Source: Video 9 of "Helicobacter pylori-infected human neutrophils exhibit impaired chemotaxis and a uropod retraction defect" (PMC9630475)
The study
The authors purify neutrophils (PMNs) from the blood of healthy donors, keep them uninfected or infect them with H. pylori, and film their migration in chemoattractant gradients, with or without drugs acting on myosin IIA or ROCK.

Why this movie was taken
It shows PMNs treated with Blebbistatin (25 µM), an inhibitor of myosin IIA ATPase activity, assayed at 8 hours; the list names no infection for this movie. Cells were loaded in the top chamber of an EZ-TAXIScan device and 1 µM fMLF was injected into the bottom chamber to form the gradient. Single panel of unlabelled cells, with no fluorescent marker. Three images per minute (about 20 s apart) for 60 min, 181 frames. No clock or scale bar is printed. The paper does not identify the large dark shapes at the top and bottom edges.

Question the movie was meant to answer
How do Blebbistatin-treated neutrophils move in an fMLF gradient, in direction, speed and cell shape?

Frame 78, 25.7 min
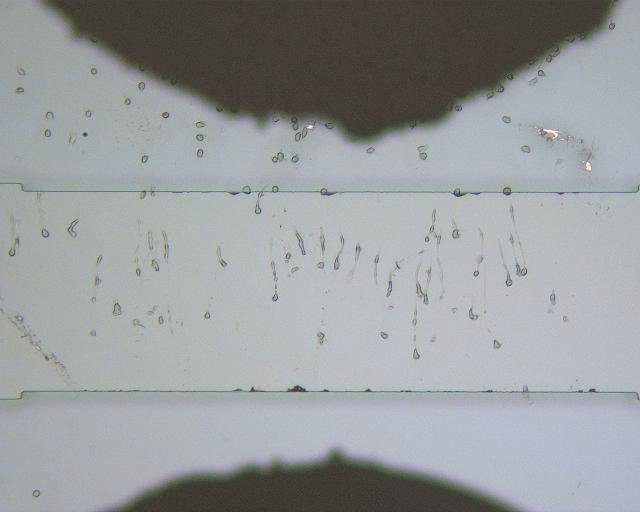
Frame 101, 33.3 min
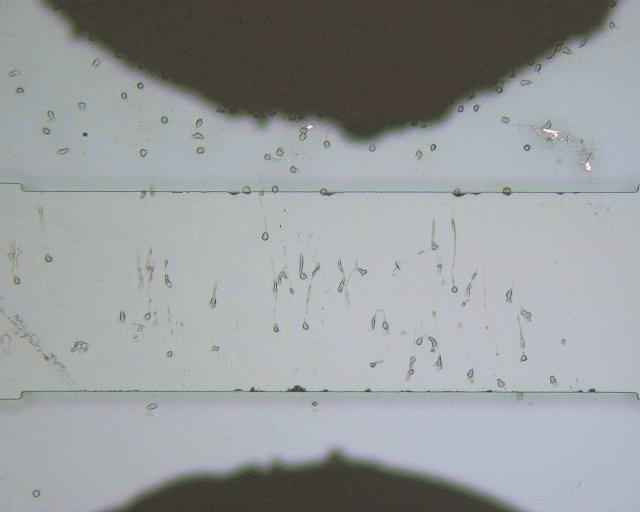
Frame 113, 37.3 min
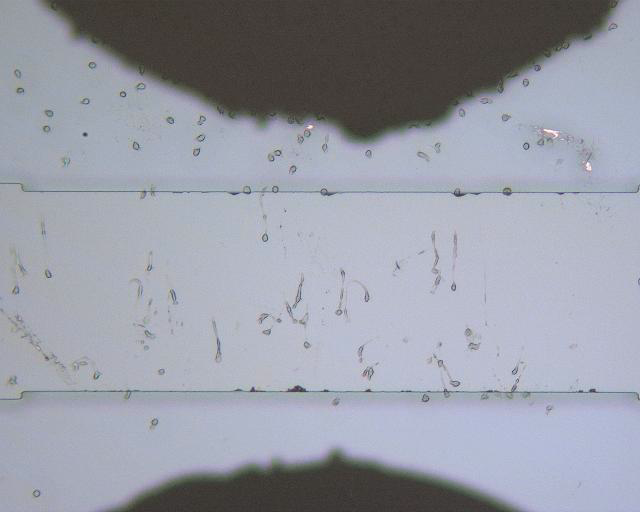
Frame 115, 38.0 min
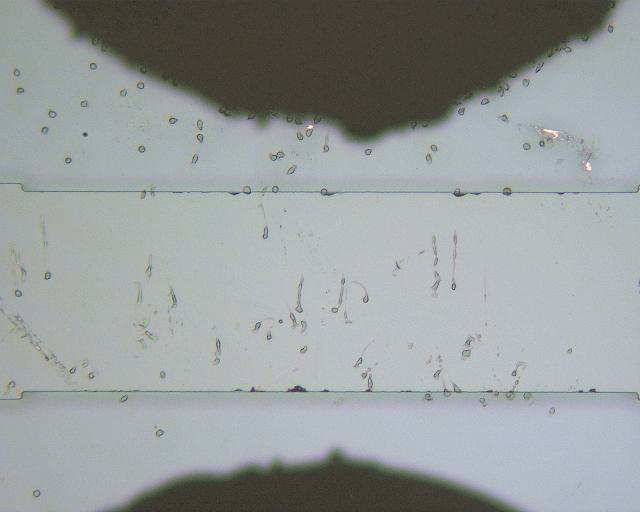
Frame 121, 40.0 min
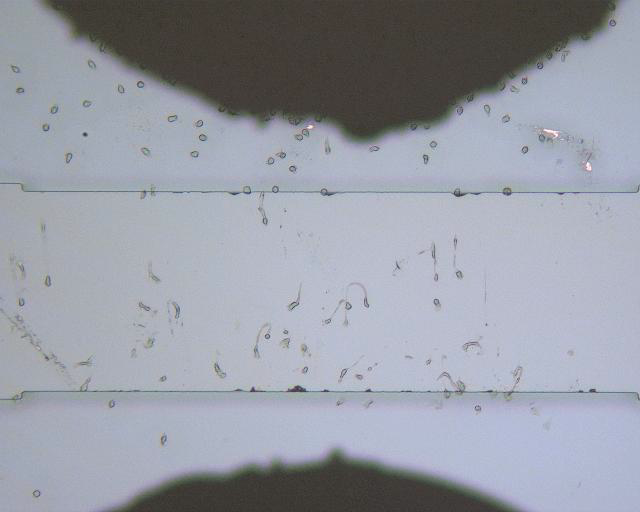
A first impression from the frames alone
One tethered neutrophil may split into two parts that both crawl toward fMLF. Frames: what looks like one compact body at about 26 min draws out a long thread. By 47.7 min (frame 144) the leading body has no visible link to the thread. By 52.0 min the thread's swelling has gathered into a cell-sized body, which moves down the gradient faster than the piece that had led it, and it later grows and stretches a new tail. Known: small anucleate fragments of neutrophils can crawl. Inference: with myosin IIA inhibited, the cell may tear into two parts that each polarize, and the rear part may hold the nucleus and most of the cell. Two overlapping cells at 26 min, or a link too thin to see, would look the same.

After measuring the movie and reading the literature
Two drug-treated neutrophils each split into crawling pieces
In a film of human white blood cells with the contractile motor myosin IIA blocked, two cells that were followed each stretched into a thread and visibly came apart into two pieces, and both pieces moved toward the bait.

What could not be tested comes first. There is no membrane or nuclear dye, so full scission and the place of the nucleus are unknown. Splits per cell were not counted with and without drug, so Blebbistatin is not shown to be the cause.

A crawling neutrophil normally pulls in its rear with myosin IIA. Here the motor is inhibited and cells trail long threads. The reported cell can be followed from about frame 7 as one outline under the ledge to one compact body at frame 78; a side lobe at frames 72-77 was drawn back in, and no other cell was seen to arrive. It then drew a thread. At frames 142-146 the leading body parted from it and the gap fell to background. The thread recoiled and rounded up. At frames 155-166 this rear body moved 3.3 px per frame down-gradient while the front piece went sideways; earlier the front had made about 2.2 px per frame. The rear later enlarged and drew a new tail.

Was it one cell? With threads removed, the pieces measured 55-88 and 77-95 px2 against a median of 127 for entering bodies, and summed darkness held at about 30 across the split. Two measurements go the other way: that sum exceeds the 19.8-23.9 of the compact cell at frames 78-80, and the rear piece grew to 155-167 px2, above the 126 of untreated cells. Spreading and more visible edge could explain both (inference), but two cells in single file stay at about 20%.

A second cell in the movie, x about 210, shed a front piece near frame 70; its rear gathered, crawled and caught up by about frame 112. That makes 2 followed cells, both chosen because they looked split. One Y-27632 cell in Video 11 parted similarly, less cleanly.

Motile bodies below 75 px2 were 17 of 32 tracks here and 0 of 67 in untreated Video 3. This includes heads on faint tails, compares one movie each, and untreated cells cross sooner. Small bodies were slightly slower than large ones here (2.03 against 2.29 px per frame). In Video 3, one thread-joined pair comes to lie apart at frames 34-46 and was not followed back, so parting without drug is not excluded.

The source passages report elongation, failed uropod retraction and trapped nuclear lobes, not splitting; Figure 5 counts no pieces and shows one Blebbistatin cell with its nucleus in the broad end. Figures 6, 7 and the supplement PDF were not opened. Breaking of migrating cells and crawling leukocyte fragments are known in kind, partly from memory.

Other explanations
1. Two neutrophils in single file that later part (about 20%). For: crowded entry, late rear size, the higher summed darkness. Against: single outline at frames 7-20 and 78-82; small opened areas.
2. A thread below resolution still joins the pieces (about 10% through frame 166). For: no membrane label, pale rows near noise. Against: the thread recoils while the front goes on and turns.
3. Tracking mix-up or image artefact (below 5%): against it, every frame was viewed and steps are small.
4. The small-body excess comes from heads still on faint tails. Likely in part, so a check is not counted as splits.
5. Stretching and parting that also occur without drug. A check leaves this open; 0 of 67 small tracks in Video 3 argues against its being common, though untreated cells leave the terrace sooner.

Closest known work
Nearest opened: PMC9630475 (source, passages): same movie, and the elongation that comes before the parting. Left as new: parting into two crawling pieces.
PMC3808352 (opened in passages): filamin-A-null neutrophils elongate because the uropod is not retracted, with a similar defect cited for myosin light chain kinase inhibition; the passages returned describe no two-piece splitting.
Not opened, abstract openings only: PMC10723291, the C. elegans distal tip cell fragments as it migrates when the Rac pathway is lost; PMC4552846, anucleate leukocyte fragments bleb after cutting.
From memory, unverified: crawling anucleate neutrophil fragments (cytokineplasts) and shattering of DOCK8-deficient T cells; checks did not return those papers.

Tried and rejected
The claim that small bodies measure a split rate was dropped: a check (Video 9 17 of 32, Video 5 53 of 72, Video 10 9 of 10, Video 11 15 of 65, Video 3 0 of 67) includes heads still on tails. A check counted the same bodies repeatedly and was replaced by tracks. The left member of the pair (frames 99-124) looks like a further split, but a faint neighbouring piece crosses it, so it was not counted. A check's threshold check printed nothing, so robustness to threshold is untested. Nuclear position could not be read.

